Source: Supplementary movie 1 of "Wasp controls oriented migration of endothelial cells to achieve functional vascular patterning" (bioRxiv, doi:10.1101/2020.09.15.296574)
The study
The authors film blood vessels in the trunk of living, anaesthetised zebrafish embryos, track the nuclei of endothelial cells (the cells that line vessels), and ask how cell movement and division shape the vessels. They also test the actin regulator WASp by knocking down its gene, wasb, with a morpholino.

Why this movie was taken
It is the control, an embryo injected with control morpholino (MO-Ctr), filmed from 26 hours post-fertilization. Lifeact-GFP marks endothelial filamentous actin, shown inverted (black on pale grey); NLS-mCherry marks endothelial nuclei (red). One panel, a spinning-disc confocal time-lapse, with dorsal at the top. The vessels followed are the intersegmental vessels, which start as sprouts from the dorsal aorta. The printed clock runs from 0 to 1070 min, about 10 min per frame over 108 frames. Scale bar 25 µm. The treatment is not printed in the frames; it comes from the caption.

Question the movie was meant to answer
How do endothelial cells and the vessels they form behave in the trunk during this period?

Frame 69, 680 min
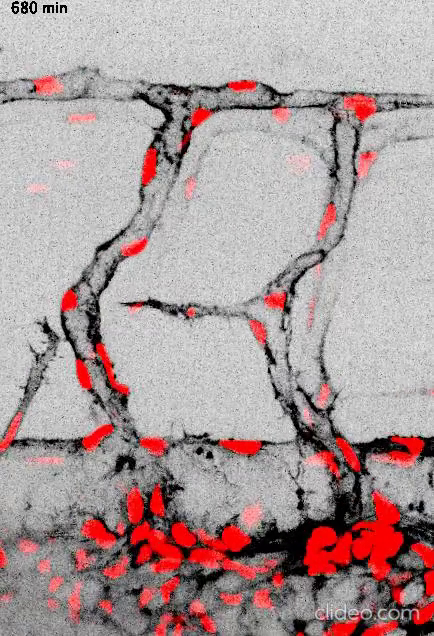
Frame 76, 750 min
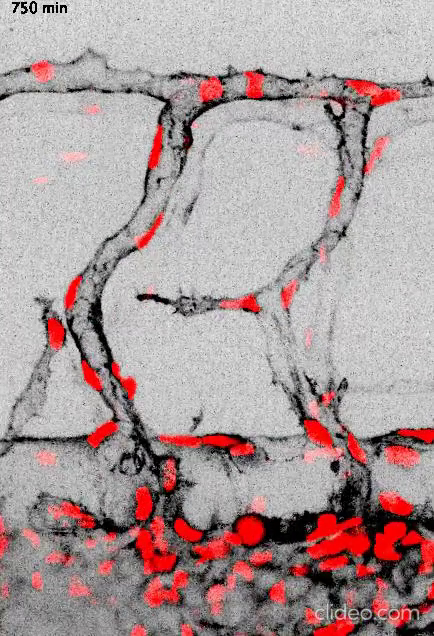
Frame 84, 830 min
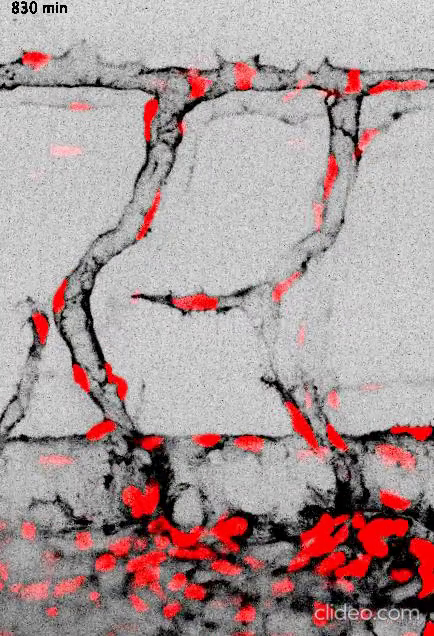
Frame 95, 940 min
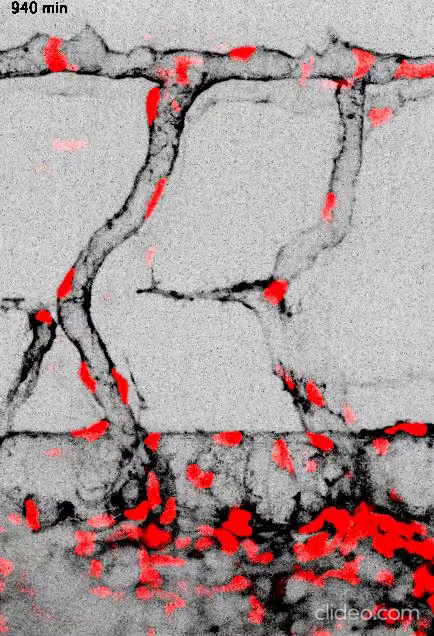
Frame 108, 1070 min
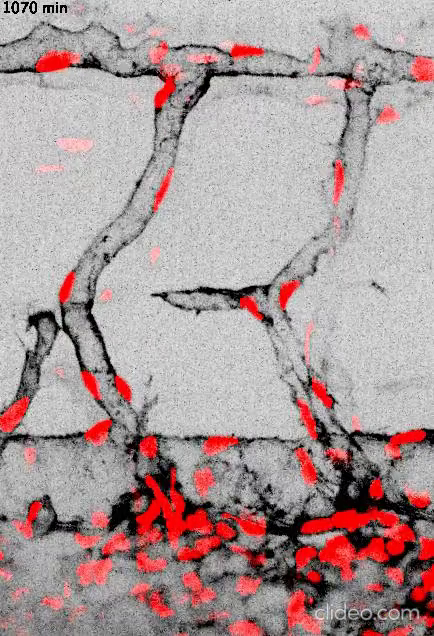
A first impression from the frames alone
A joined vessel seems to lose its lower segment and is then rebuilt from the vein. Seen: from about 730 min Lifeact fades in this segment. By 850-910 min no nucleus and almost no wall can be followed between the bend and a filopodial venous stump. The upper half and the side sprout persist as a tube closed below. From 970-1000 min venous nuclei and paired actin edges fill the gap. Known: artery-to-vein remodelling is usually pictured as one root regressing while the venous link stays continuous. Inference: this vessel may pass through an open-ended intermediate in which early endothelium withdraws dorsally and a second venous wave refills the gap, perhaps along remaining matrix or thin actin strands. The fading also reaches the upper half, so focus contributes, but the loss is much deeper below.

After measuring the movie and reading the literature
Vein's lower wall fades, then refills
In one vessel of one control fish, the lower part of a newly forming vein stood almost without cell nuclei for about three and a half hours, and with very little visible actin for nearly three of them, before cells from below moved in; whether the tube actually broke cannot be told from this movie.

One of the two fully visible intersegmental vessels in this single control movie joins the cardinal vein early and is becoming a vein. Late in the movie its lower half fades. Whether it broke cannot be settled: that needs z-planes, a membrane marker or perfused dye, and the file is a projection.

The fading is real. Between bend and stump, Lifeact wall signal falls from 150 at frame 71 to 15 at frame 81, stays at 15-33 to frame 97 and is 159 at frame 99, while the neighbouring artery is steady. The nuclei give the sequence: the segment's own nuclei slide dorsally and are gone by about frame 75, actin drops as the last ones leave, a stump cell divides at frames 90-91, and nuclei enter from below at about frames 98-101. Dorsal withdrawal and refill from below are therefore seen in this vessel. That the refilling cells are venous is inferred from position.

An open end is not shown, nor is a continuous wall. Measured against local background, a faint residual exceeds null in 81 of 84 row-blocks at frames 81-94, and a thin strand reaches from the stump towards the bend at frames 88-91. But a deeper, probably contralateral vessel has the same residual level and there is no dip between the two, so this light may not belong to the vessel. Between-wall estimates at frames 86-94, from few rows, are near zero, which also speaks against a persisting wall. In favour of continuity, the deeper vessel lost its edges while a pale nucleus stayed in place, so vanished actin edges need not mean a vanished vessel. I favour a thin, actin-poor stretch at 55%, a true break at about 25%, and a mainly optical effect at 20%. Optics probably contribute, since the upper half and the deeper vessel fade too; yet they do not recover when the gap does.

No equal gap was found in the age-matched wasb knockdown (0 of 2 vessels, a check, by eye), and the other two movies are of later stages.

The paper measures the underlying cell exchange. Its montage of this movie stops at 38:20, as fading begins, and draws a continuous vein; Fig. 2 and most supplementary pages were not opened. The nearest known result is replacement of arterial by venous cells in Weijts and colleagues. Geudens and colleagues report thin connections, collapse with reconnection and detachment at the aortic connection. What is left as new is a lag of hours between outflow and refill, in one vessel.

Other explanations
1) True transient break, open-ended intermediate (about 25%). For: no clear wall over about 50 px at frames 81-97; brushy protrusions on the stump as at a free end; residual not assignable to this vessel. Against: strand at frames 88-91; refill on the same path; thin intermediates are known at other vessel ends. Not excluded.
2) Mainly optical: lost planes, depth or local shading (about 20%; likely contributes to the fading in any case). For: the upper half and the deeper vessel fade in the same window; the kymograph shows actin returning over the whole height within one or two frames, which a plane change could also give. Against: the artery, stump, bend sprout and horizontal line stay visible; nuclei were seen leaving and re-entering; the gap recovers but the upper half and deeper vessel do not, so one shared optical cause does not fit; PTU in the bath makes pigment less likely.
3) Global bleaching or repeated frames: rejected (stable artery; uniform inter-frame differences).

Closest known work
Nearest: PMC6294260 (Weijts 2018, passages opened): once joined to the vein, endothelium moves upstream, arterial cells leave to the DLAV and cardinal-vein cells replace them, some dividing. Same: outflow, refill from below, division. Left as new: a stretch without nuclei and almost without visible actin for hours between outflow and refill, in 1 vessel.
PMC6737902 (Geudens 2019, passages opened): primary vessels regressing from the aorta show 'thin membrane connection', 'lumen collapse and reconnection' and full detachment. Same: thin and reconnecting states. Differs: aortic connection, scored in ccbe1 morphants without secondary sprouts.
PMC3795766 (Kochhan 2013, passages opened): an eye vessel thins to a unicellular tube before detaching. Differs: permanent pruning, no refill.
PMC8918813 (published version of the source, passages opened): same exchange, no gap in the passages read.
PMC4401640, PMC4401649, PMC6863948, PMC3655287: search results only, not opened. None was read whole.

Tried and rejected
Whole-field bleaching (neighbouring artery unchanged). Repeated or spliced frames. A first background taken above the embryo drifted as the dorsal vessel rose and wrongly made the gap look blank; replaced with local avascular boxes. The automated pale-nucleus tracker picked up bright nuclei at the bend and was not used, so the persistence of the deep nucleus is by eye. Scale-bar detection failed, so no micrometre values. A claim that refill visibly advances from the stump was dropped for actin: the kymograph shows near-simultaneous return; only the nuclei enter from below.

